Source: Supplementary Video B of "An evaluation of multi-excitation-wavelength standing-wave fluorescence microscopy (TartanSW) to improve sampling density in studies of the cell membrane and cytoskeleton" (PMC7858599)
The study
The authors grow cells on a flat mirror, so that laser light reflected from it forms a standing wave that excites fluorescence only in thin, evenly spaced planes parallel to the mirror. They use several excitation wavelengths, whose planes lie at different heights, and evaluate the method on cell membrane and actin.

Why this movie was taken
It is a live-cell test with an actin label. A mouse 3T3 fibroblast expresses LifeAct-GFP, which marks actin. An upright confocal microscope (40x water-dipping lens) excites the same GFP sequentially at 496, 488 and 476 nm, shown in red, green and blue; white means similar signal in all three. The colours are not different molecules. Single panel, a single merged view and not a z-stack. The printed clock runs from 00:00 to 40:00, read as min:s; the Methods give 48 s between images, but the file's 25 frames over that time suggest about 100 s per frame. Scale bar 20 µm.

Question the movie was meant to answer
Can this method be used to follow actin in a living cell over time, and are standing-wave planes seen with this label?

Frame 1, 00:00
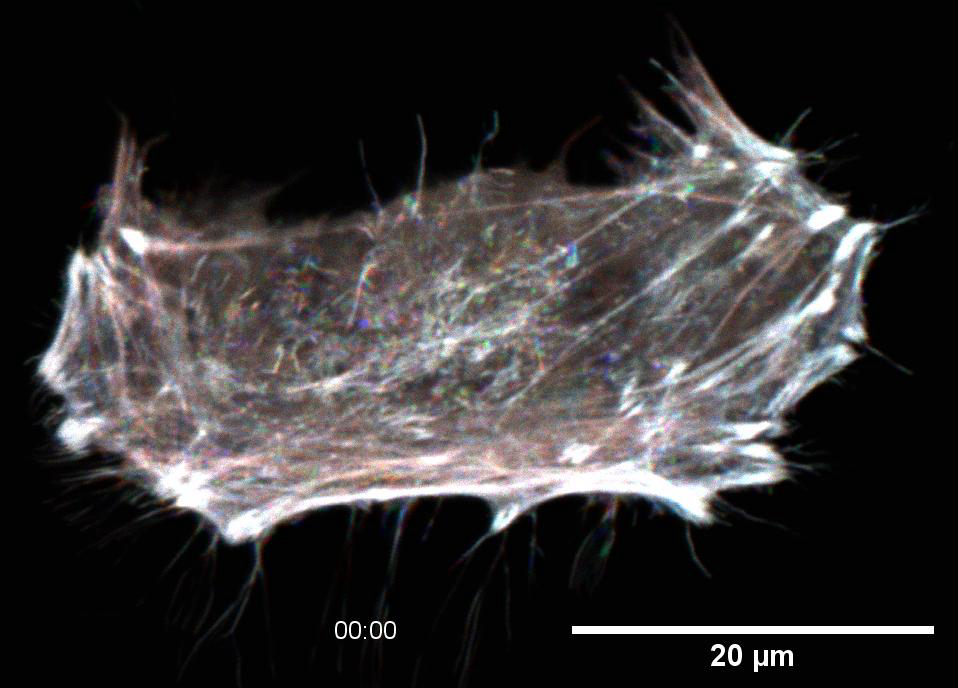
This fibroblast holds its shape by pulling on its own attachments. Actin filaments bundled with myosin II form stress fibres, which in fibroblasts generally end at integrin adhesions, while a thin actin cortex lies under the membrane and polymerisation pushes out protrusions. LifeAct-GFP binds filamentous actin, so signal reports filament density; adhesions and myosin are unlabelled.

The cell is spread, about 45 µm long, and looks to be under tension. Its thickest bundles bow inward between dense actin-rich corners, as expected when a contractile edge is pinned at a few probable adhesion sites. Straight stress fibres converge on the corners at both ends. The opposite long side differs: a thin bundle spans it, with a faint sheet of actin beyond, perhaps a lamella. Thin fibres radiating from the margin could be filopodia or retraction fibres left by a withdrawing edge; only time will separate them. Short, curled filaments over the cell body are probably cortical actin or microvilli on the upper surface.

The experiment asks whether this network can be followed live, and whether its height can be read. Most bundles respond similarly to all three excitations, and no clear standing-wave bands appear. The small interior structures that differ could reflect height, but also noise or movement between sequential exposures.

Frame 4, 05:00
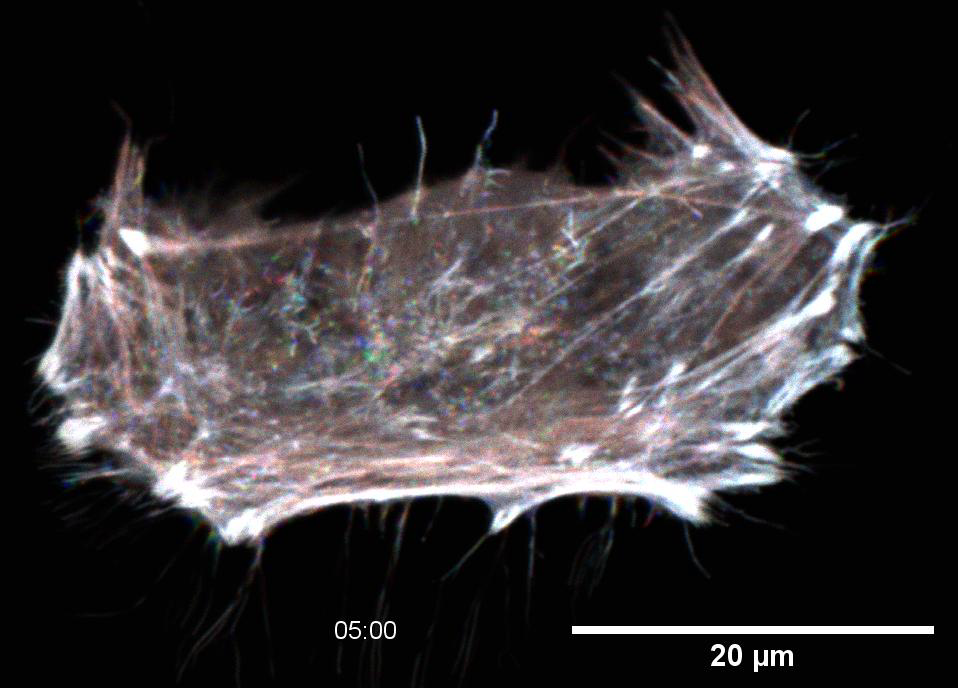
The fibroblast keeps its contractile frame while its finer actin rearranges. The inward-bowed edge, the dense corners and the straight stress fibres hold their positions for five minutes, so pull and adhesion are probably balanced; filaments inside the bundles could still be exchanging subunits, which LifeAct would not reveal.

Over the cell body, the short filaments change shape and place between exposures. The central mesh thins, a straight rod near the thin-bundle side breaks up into fainter pieces, and a small branched cluster beside a stress fibre becomes more distinct. Turnover or swaying of surface protrusions could explain this, as could a slight focus shift.

Most long marginal fibres neither grow nor shorten, which favours anchored retraction fibres over active filopodia, although no edge has withdrawn. The multicoloured specks reshuffle among the mobile structures, favouring movement between excitations over height; the lasting tint of some static bundles is not explained that way.

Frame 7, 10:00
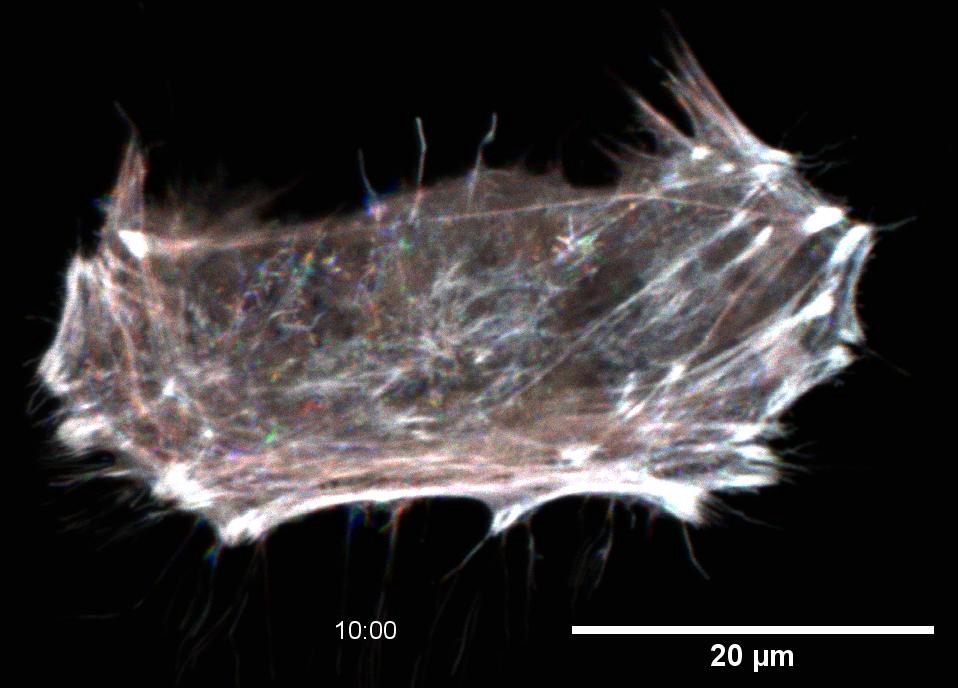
The fibroblast is remodelling the actin over its cell body while most of its load-bearing frame stays put. In the centre, a straight oblique bundle fades within the first few minutes. A mesh of fine filaments becomes clearer in its place, gradually gathering around a focus from which strands radiate. A slender stress fibre running from the branched cluster toward the far corner also dims, while its thicker neighbours persist.

Probably weakly loaded bundles are severed or lose their crosslinks, and new filaments are nucleated or drawn together. Comparable stars in the cortex of HeLa cells depend mainly on Arp2/3 nucleation rather than myosin (PMC5316839), but neither is labelled here. A slight focus shift toward the upper surface could mimic part of this exchange.

At the thin-bundle end, an inner junction of fibres condenses into a brighter actin node without moving. The bowed edge keeps its line, but its far-end corner has drawn in by about 0.3 µm since the start, so the force balance there may be starting to shift. The specks still reshuffle without forming standing-wave bands.

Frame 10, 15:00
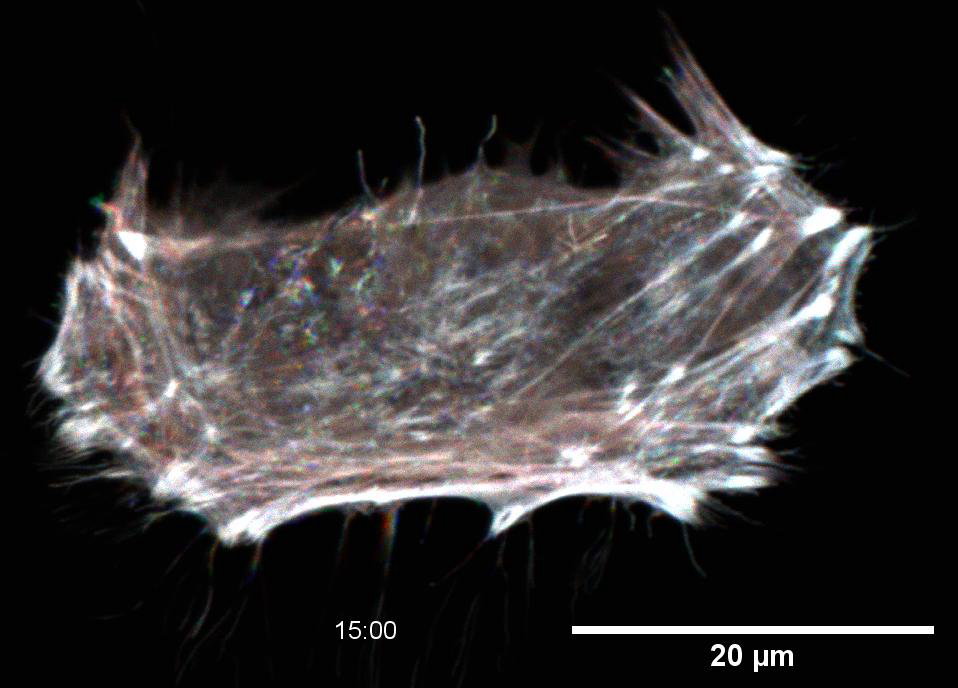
The fibroblast keeps recycling its cortical actin while its ends begin to loosen. The star-like array at the centre lasts only minutes: its focus softens from 11:40, strands still radiate from it at 13:20, and by 15:00 they have spread into a more even mesh. Probably its filaments disassemble or lose the crosslinks that gathered them, although a slight focus shift could soften it too.

Toward the thin bundle, a curled filament keeps much of its form until 13:20, then is lost among specks that rearrange in every frame. Two populations therefore seem to coexist: filaments stable for minutes, and mobile ones, perhaps swaying microvilli, that shift between excitations. The branched cluster fades, opens into thinner rods and responds relatively less at 476 nm from 11:40, which could reflect height, but no bands confirm it.

Beyond the thin bundle, the lamella gains a few pointed protrusions and its edge edges outward. The cell ends do the opposite: the dense actin clump low on the thin-bundle end dims, and the far-end corner of the bowed edge has drawn in by about 0.4 µm since the start. The rest of the frame stays pinned.

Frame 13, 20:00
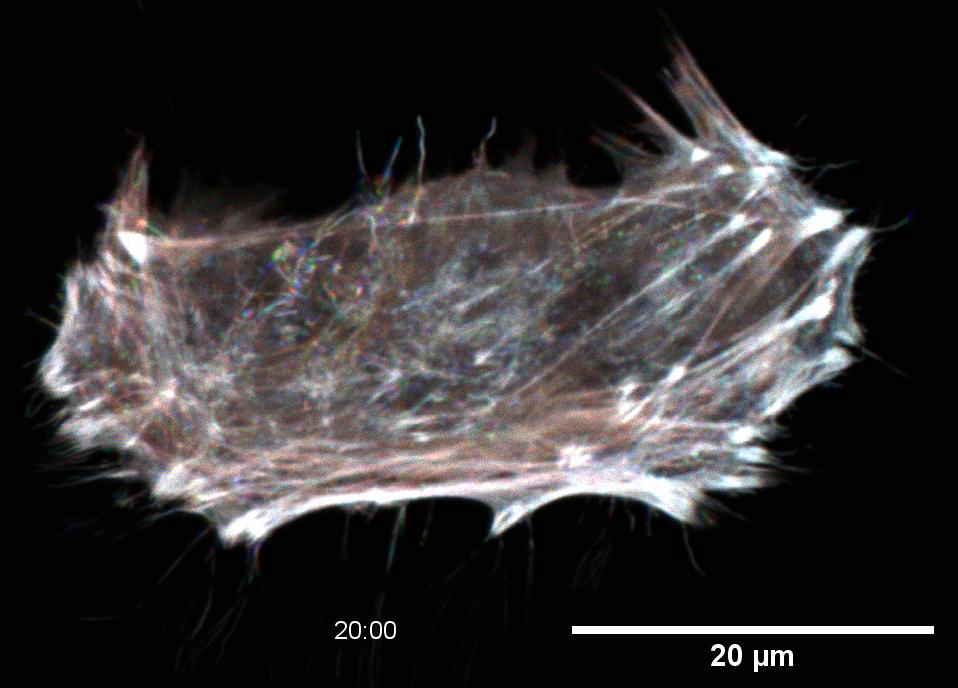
The fibroblast's upper-surface actin is its fastest-changing compartment, while slower loss of actin continues at its ends. Near the thin bundle, a rounded actin patch up to about 2 µm across appears at 16:40 and is gone by 18:20. It is strongest at 488 nm, so it probably moved or changed between sequential exposures; a small ruffle or a tuft of microvilli would fit. By 20:00 the specks nearby include longer curved filaments, perhaps microvilli lying flatter or elongating, and similar specks now appear between the far-corner stress fibres.

At the lamella margin, a slender process emerges beside the static fibres and extends about 3 µm by 20:00. It is probably a filopodium, so not all marginal fibres are anchored retraction fibres. The branched rods largely disperse, and diffuse actin foci with short radiating strands form in the central mesh by 18:20, so star-like clustering seems to recur.

The central part of the bowed edge holds. Its corners change: the dense clumps at the thin-bundle end dim and fray, and the far-end corner has now withdrawn about 0.7 µm since the start. Adhesions there are probably weakening or sliding, though none is labelled. No standing-wave bands emerge.

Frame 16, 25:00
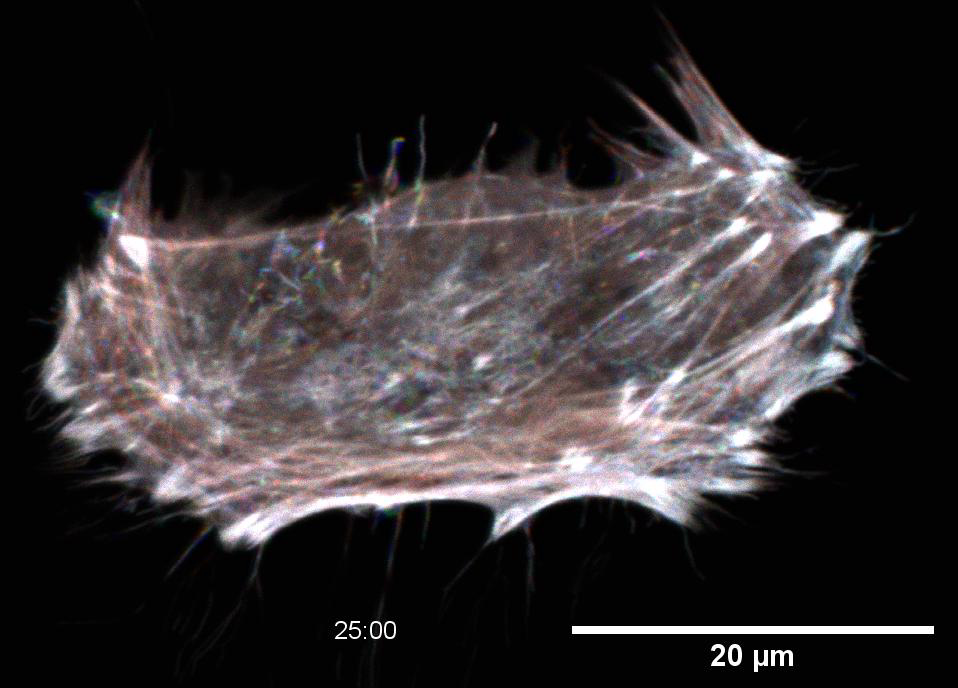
The fibroblast's free actin processes keep moving, while the actin bands bordering its two ends begin to break down. At the thin-bundle end the smooth peripheral arc opens into separate spikes and the dense clumps below it keep fading. At the far end the outer arc thins, and the bowed edge's corner frays as it draws in by another 0.2 µm or so. The dense corners at the two ends of the thin bundle stay bright, so this is local loss, not a general focus change.

The young filopodium beyond the thin bundle has stopped lengthening. Its tip thickens and bends over by 23:20 and stays hooked and mottled at 25:00, so it is probably unattached and swaying. On the upper surface, the tangle resolves into connected, branching filaments at 23:20, then into short rods and specks by 25:00, which suits flexible microvilli better than a fixed network. The star-like foci blur into a finer, more even central mesh.

A small actin-rich protrusion, perhaps a ruffle, flares beside the dense corner at the thin bundle's end at 25:00, where a similar one showed at 15:00. The paired fringes at 23:20 come from a shift of about 0.15 µm between exposures, not height, and no standing-wave bands appear.

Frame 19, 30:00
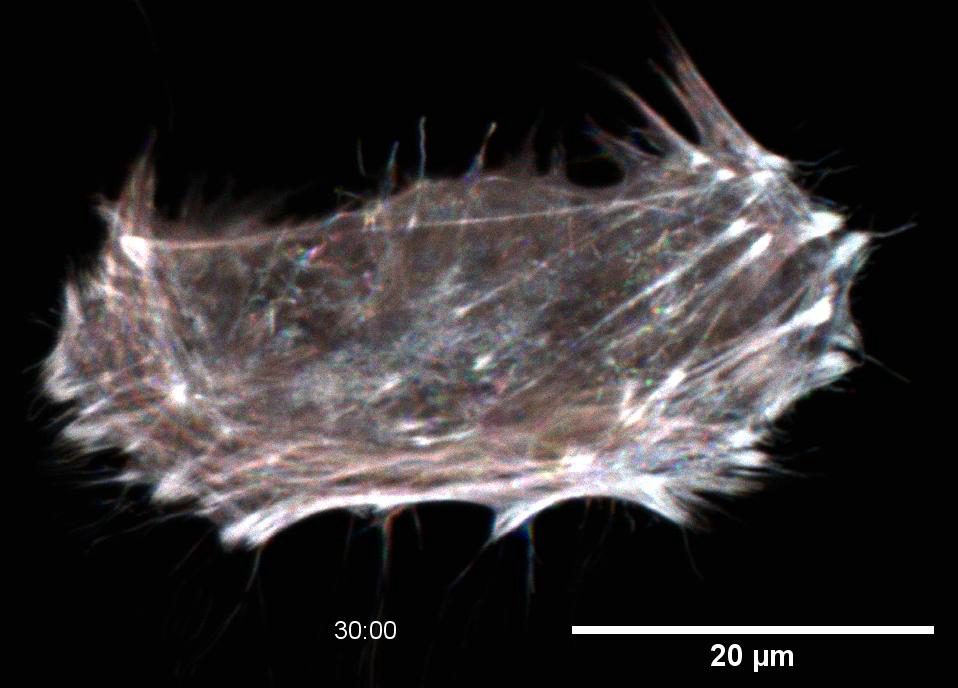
The fibroblast starts to draw the actin at its thin-bundle end inward. The actin node there, which had brightened in place, shifts about 0.4 µm toward the cell centre between 25:00 and 30:00. Fibres linking it to the thin bundle's dense corner sharpen into converging strands, while that corner stays put. Myosin pull is a likely cause, but myosin is unlabelled.

The edges outside keep giving way. Both end arcs become spikier, and the bowed edge's far corner withdraws about another 0.2 µm, leaving fine fibres behind it; the centre of the bow holds.

Among the fibres converging on the far corner, the longest keeps its thick corner half but fades at its inner end. A finer fibre nearby has lost the part nearest the corner by 26:40, so single cables seem to disassemble from one end. A fine oblique fibre toward the cell centre grows more distinct. Surface rods and specks become denser between these fibres and still differ between excitations, as swaying microvilli would.

The hooked filopodium looks looped at 26:40, then slender and nearly straight by 30:00, so its bend was reversible. The presumed ruffle shrinks to short spikes. No standing-wave bands emerge.

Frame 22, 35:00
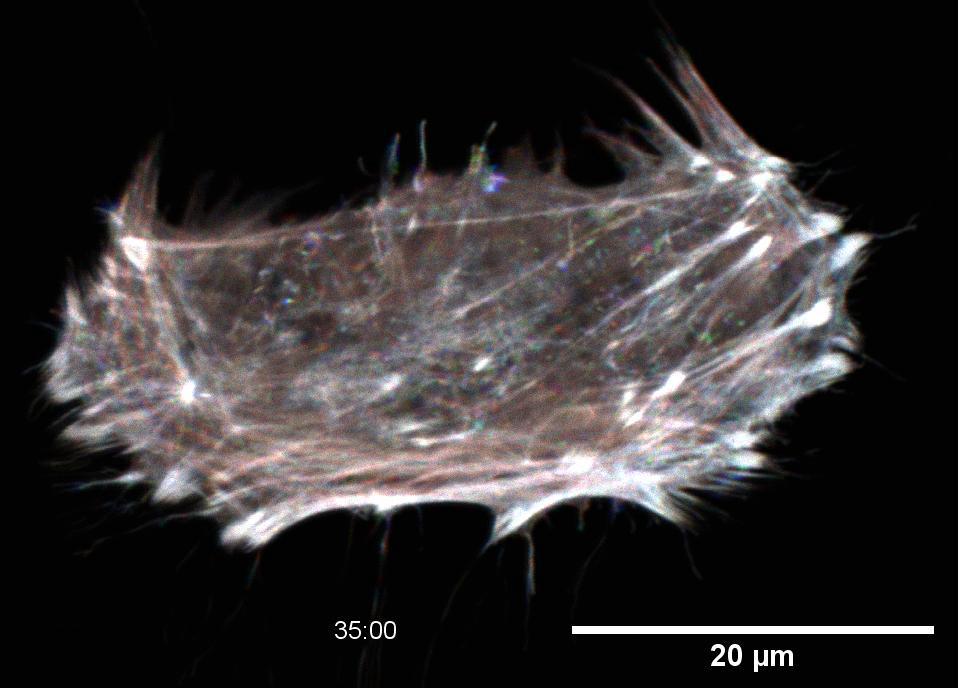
The fibroblast goes on pulling its thin-bundle-end cables together as its ends retract. Fibres between the thin bundle's dense corner and the bright actin node form clear, converging strands, and the node creeps another 0.6 µm or so inward over the five minutes while the corner stays still. Myosin tension may be dragging a weak adhesion or an unanchored junction, but neither protein is labelled.

The bowed edge's far corner withdraws by about 0.3 µm more and splits into fine radiating fibres, and the outer arc at the far end has mostly broken into spikes. These fibres form as the edge withdraws, which fits retraction fibres. The lamella side instead advances by about 0.3 µm at its middle.

Near the far corner, the long stress fibre's inner end frays into finer strands, which favours gradual disassembly. The oblique fibre beside it dips at 31:40, then looks more continuous by 35:00.

Along the lamella, patches strong in single excitations appear at filopodial bases by 33:20, and one remains at 35:00. They are probably small, fast-moving ruffles. The tangle near the thin bundle becomes sparser specks, but a curled filament between the stress fibres persists through the interval. No standing-wave bands emerge.

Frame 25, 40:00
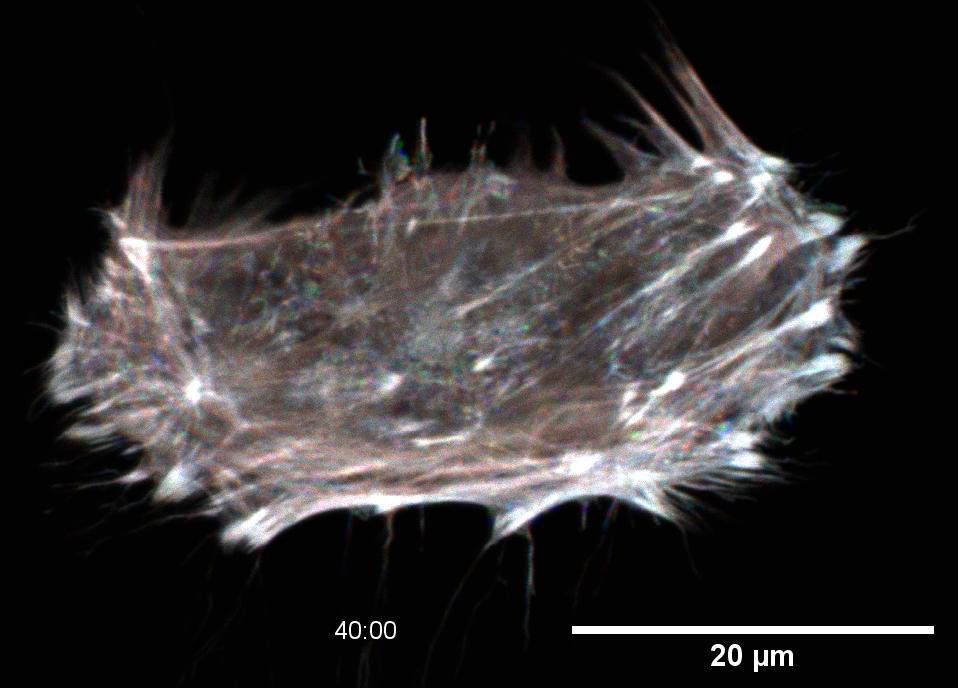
The fibroblast goes on drawing actin toward the node at its thin-bundle end. The node creeps inward by a further 0.4 µm or so, and by 38:20 fine strands fan out from it more clearly toward the cell end, making a star-like array. Continued motion favours a myosin-pulled junction or sliding adhesion over a fixed anchor. The dense corner keeps its position but grows a tip toward the node, lengthening from about 2.1 to 2.7 µm, as if actin were being aligned along the line of pull.

On the lamella, the patch seen at 35:00 changes its excitation balance by 36:40, then fades to a pale remnant, fitting a short-lived ruffle. A neighbouring filopodium broadens and bends, ending in a tangle, while the surface specks near the thin bundle become denser again.

Over 40 minutes the centre of the bowed edge has held, but its far-end corner has drawn in by roughly 1 to 2 µm and frayed, the thin-bundle end has lost most of its lowest dense clump, and the lamella has advanced by 0.5 to 1 µm. Live actin can therefore be followed, but without visible standing-wave bands its height cannot be read here.

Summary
This fibroblast slowly shifts its outline while rebuilding the actin inside it. The centre of the bowed edge and the dense corners at the ends of the thin bundle persist from 00:00 to 40:00, consistent with myosin tension balanced by adhesions, neither of which is labelled. Both cell ends give way. The far-end corner of the bowed edge draws in by roughly 1 to 2 µm and frays into fine fibres, the dense clumps at the thin-bundle end fade, and the smooth arcs at both ends break into spikes. The lamella side advances by 0.5 to 1 µm, and total spread area falls only about 3%.

Cortical actin turns over faster. A star-like array forms centrally by 10:00 and disperses by about 15:00, with a weaker recurrence at 18:20. Surface specks change at every exposure, probably as moving microvilli. A filopodium emerges by 20:00, bends and later straightens. An actin node at the thin-bundle end brightens in place by 10:00, then creeps inward from about 25:00 as strands converge on it.

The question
The movie answers this partly. Live actin can clearly be followed: at 00:00, 20:00 and 40:00 many of the same bundles remain identifiable, with remodelling between them. Standing-wave planes are not visibly resolved; no frame shows ordered bands, so height cannot be read. In the paper's membrane-labelled live cell, nested coloured contours are plain at the start, so ordered bands can be seen live with a continuous label, although its dye and wavelengths may differ. Here the brief multicoloured specks fit movement between sequential excitations better. The lasting tint, relatively stronger at 496 nm on the thin bundle and lamella and weaker at the far margin, varies smoothly and could reflect height, but also unequal excitation or scaling. Planes lie λ/2n apart (PMC4258645), so those for 476 and 496 nm differ in spacing by only about 4% and drift out of step over a couple of micrometres of height; sparse filaments would also sample bands poorly. Their absence does not show that standing-wave excitation failed.

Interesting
1. The actin node stays put until about 23:20, then moves inward about 1.3 µm by 40:00 as strands converge on it and the dense corner extends a tip toward it. It may be a myosin-pulled junction or a sliding adhesion. The motion is clear; the cause is uncertain. Imaging labelled paxillin and myosin light chain, then cutting individual strands by laser, would separate these.

2. The star-like cortical array at 10:00 disperses within minutes, and weaker clustering recurs at 18:20. Similar stars in HeLa cells depend mainly on Arp2/3 rather than myosin (PMC5316839). I am moderately confident of the first array, less so of recurrence, because focus may shift. Fast z-stacks with Arp2/3, formin or myosin inhibition would test it.

3. Both ends retract while the lamella side advances and the notch beside it becomes rounder, its floor moving out by about 0.5 µm. This may mean a slow turn of the cell's polarity toward the lamella, or simply weakening anchors at the ends. In other cells, adhesions slide inward and disassemble after a local rise in traction (PMC11217342). The shape change is clear, but its cause is a guess, and light stress is possible. Traction-force imaging with adhesion and membrane markers, plus low-light controls, would help.

